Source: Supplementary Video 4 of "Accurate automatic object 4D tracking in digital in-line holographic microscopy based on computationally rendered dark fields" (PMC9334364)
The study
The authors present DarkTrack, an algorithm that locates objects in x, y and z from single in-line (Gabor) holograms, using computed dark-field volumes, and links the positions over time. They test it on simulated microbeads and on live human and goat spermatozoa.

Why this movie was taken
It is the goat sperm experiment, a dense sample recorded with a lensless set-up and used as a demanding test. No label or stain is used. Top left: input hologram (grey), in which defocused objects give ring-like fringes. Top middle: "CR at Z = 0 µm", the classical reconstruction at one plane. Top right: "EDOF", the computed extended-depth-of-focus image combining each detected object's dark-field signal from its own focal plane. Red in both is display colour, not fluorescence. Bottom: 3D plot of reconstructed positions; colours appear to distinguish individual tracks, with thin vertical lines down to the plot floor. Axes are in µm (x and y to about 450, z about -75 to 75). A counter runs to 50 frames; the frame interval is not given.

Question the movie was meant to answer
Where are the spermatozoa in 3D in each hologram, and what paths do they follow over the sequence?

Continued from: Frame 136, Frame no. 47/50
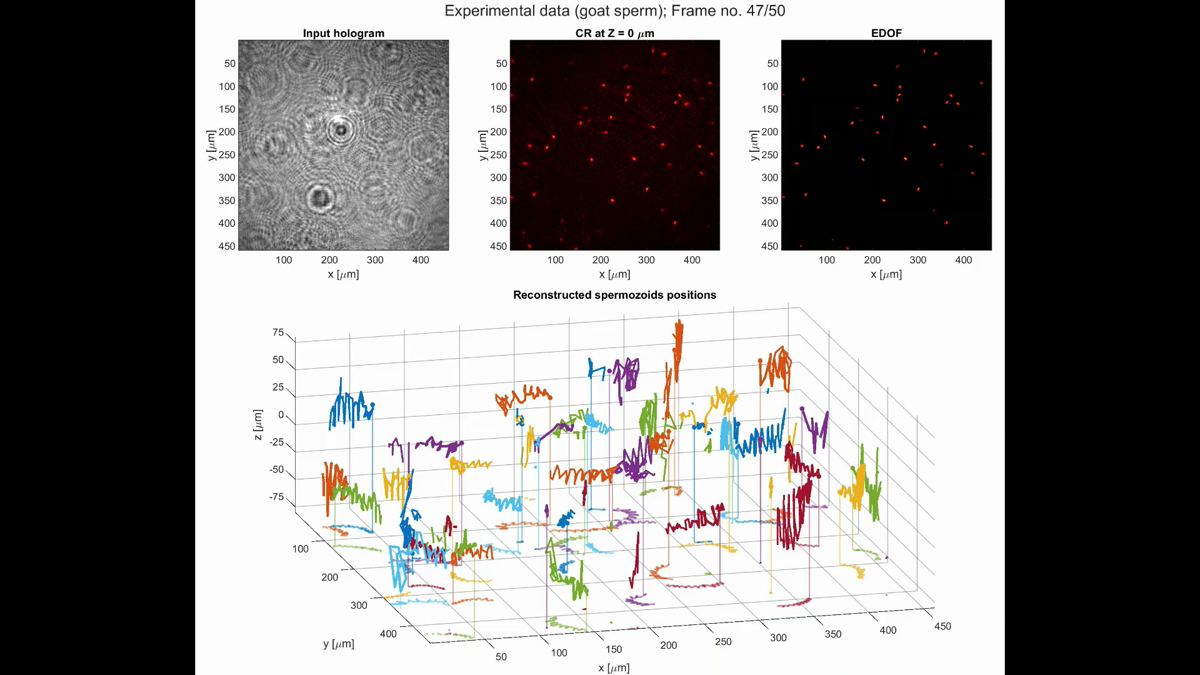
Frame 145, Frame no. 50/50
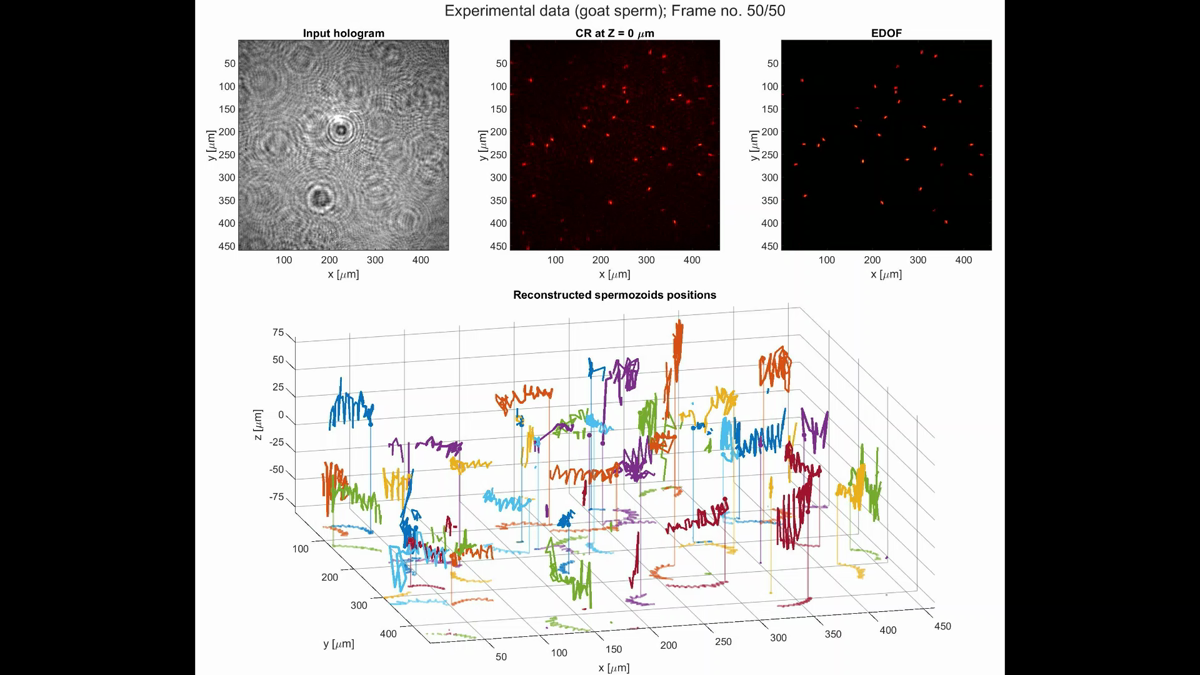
The motile sperm are still swimming as the recording ends, with moving heads shifting roughly 2 to 9 µm in three steps. Over the whole sequence about thirty of some forty well-tracked heads advance, most by 25 to 60 µm, while about ten stay within 2 µm. Their flagella therefore probably beat throughout, with no visible sign of a common speed-up or arrest.

The pair near x 80 µm closes again, from about 28 to 17 µm, so a crossing remains possible. Near x 260, y 120 µm, one pair widens from about 11 to 22 µm while another closes to about 10 µm, as independently swimming cells would.

One track high in the volume drops some 50 µm or more in a single step with little sideways travel. Its head is then within 10 µm of another cell in projection, so depth error or mislinking is far likelier than a dive. The spot at the low-x edge disappears again.

Most swimmers have now bent into arcs, and the bend depends on level: sperm low in the volume curve counterclockwise in the image, and nearly all those high in it curve clockwise. This suggests two populations following opposite walls. Vertical swimming remains uncertain.

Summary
Goat sperm swim when ATP-powered dynein motors bend the flagellum and push the dense head forward. Here only heads are resolved, so flagellar beating is inferred from displacement. At frame 2, roughly forty cells lie dispersed through the volume. By frame 6 most move in differing directions while about ten stay put, which argues against bulk flow. About three in four well-tracked heads are motile: they gain about 1 µm of net distance per step along small zigzags, most covering 25 to 60 µm by frame 50, with no visible common speed-up or arrest. One zigzag takes about five steps, swings the head about 5 µm and carries it about 5 µm forward. Some cells meet in projection: a pair overlaps by frame 12 and has separated by frame 18, and another is merged from frame 41 to 43 and opens by frame 45, with no sign of sticking. Still cells remain still to the end. Tall depth swings, up to about 50 µm, probably reflect depth error more than swimming. Some tracks also break, restart or switch cells.

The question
The movie answers partly. It locates most heads in each hologram, spread across much of the -75 to 75 µm range, and it shows lateral paths well. By frames 45 and 50, the head spots and floor traces show zigzagging cells that advance in different directions beside cells that remain still. The 3D view can mislead: the two far-right columns at frames 18 to 29 look stationary, yet those sperm swim 40 to 50 µm overall, partly along the line of sight. Depth is less secure: those tall swings and the single-step drop at frame 50 are implausible as swimming at the pace of the lateral tracks. Identity is uncertain near crossings (frames 12 to 18), and tracks switch cells at frames 3 and 25. Without a frame interval, real speeds cannot be obtained, so the cells cannot be called fast or slow, and no independent measurement shows which depths are correct.

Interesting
First, the direction of turning follows depth. All twelve of the lowest well-tracked swimmers (estimated z below about -20 µm) curve counterclockwise in the image, while nine of the ten highest (above about 20 µm) curve clockwise; the few between are mixed. Sperm with one built-in handedness following two opposite walls would do this, although the movie does not show the walls. I am fairly sure of the pattern and less sure of the cause. Locating the chamber surfaces, or repeating in a deeper chamber, would test it. It also suggests that depth is right on average, even where single steps are wrong.

Second, in the two tall tracks followed step by step, depth oscillates with the same period as the sideways head swing, about four to five steps. Random error should not keep time with the beat. A flattened head that rolls and changes its scattering could bias the depth at each turn; true vertical motion of 40 to 50 µm within one 5 µm head swing is unlikely. In the same paper's human sperm movie, a sparser sample, depth swings are only a few micrometres. Sampling may still alias a faster beat, so faster recording with head orientation would settle it. The advance of about 2.5 µm per half-cycle resembles the roughly 2.3 µm per beat crossing implied by ram sperm averages (75 µm/s and 32 Hz, quoted in PMC6199306), so the swimming could be quite ordinary.

Third, about ten spots do not move, including a faint one near x 168, y 148 µm. They could be dead, immotile or surface-bound sperm, or debris. I am confident they are stationary and unsure why. A viability stain and a gentle flow would help separate these possibilities.

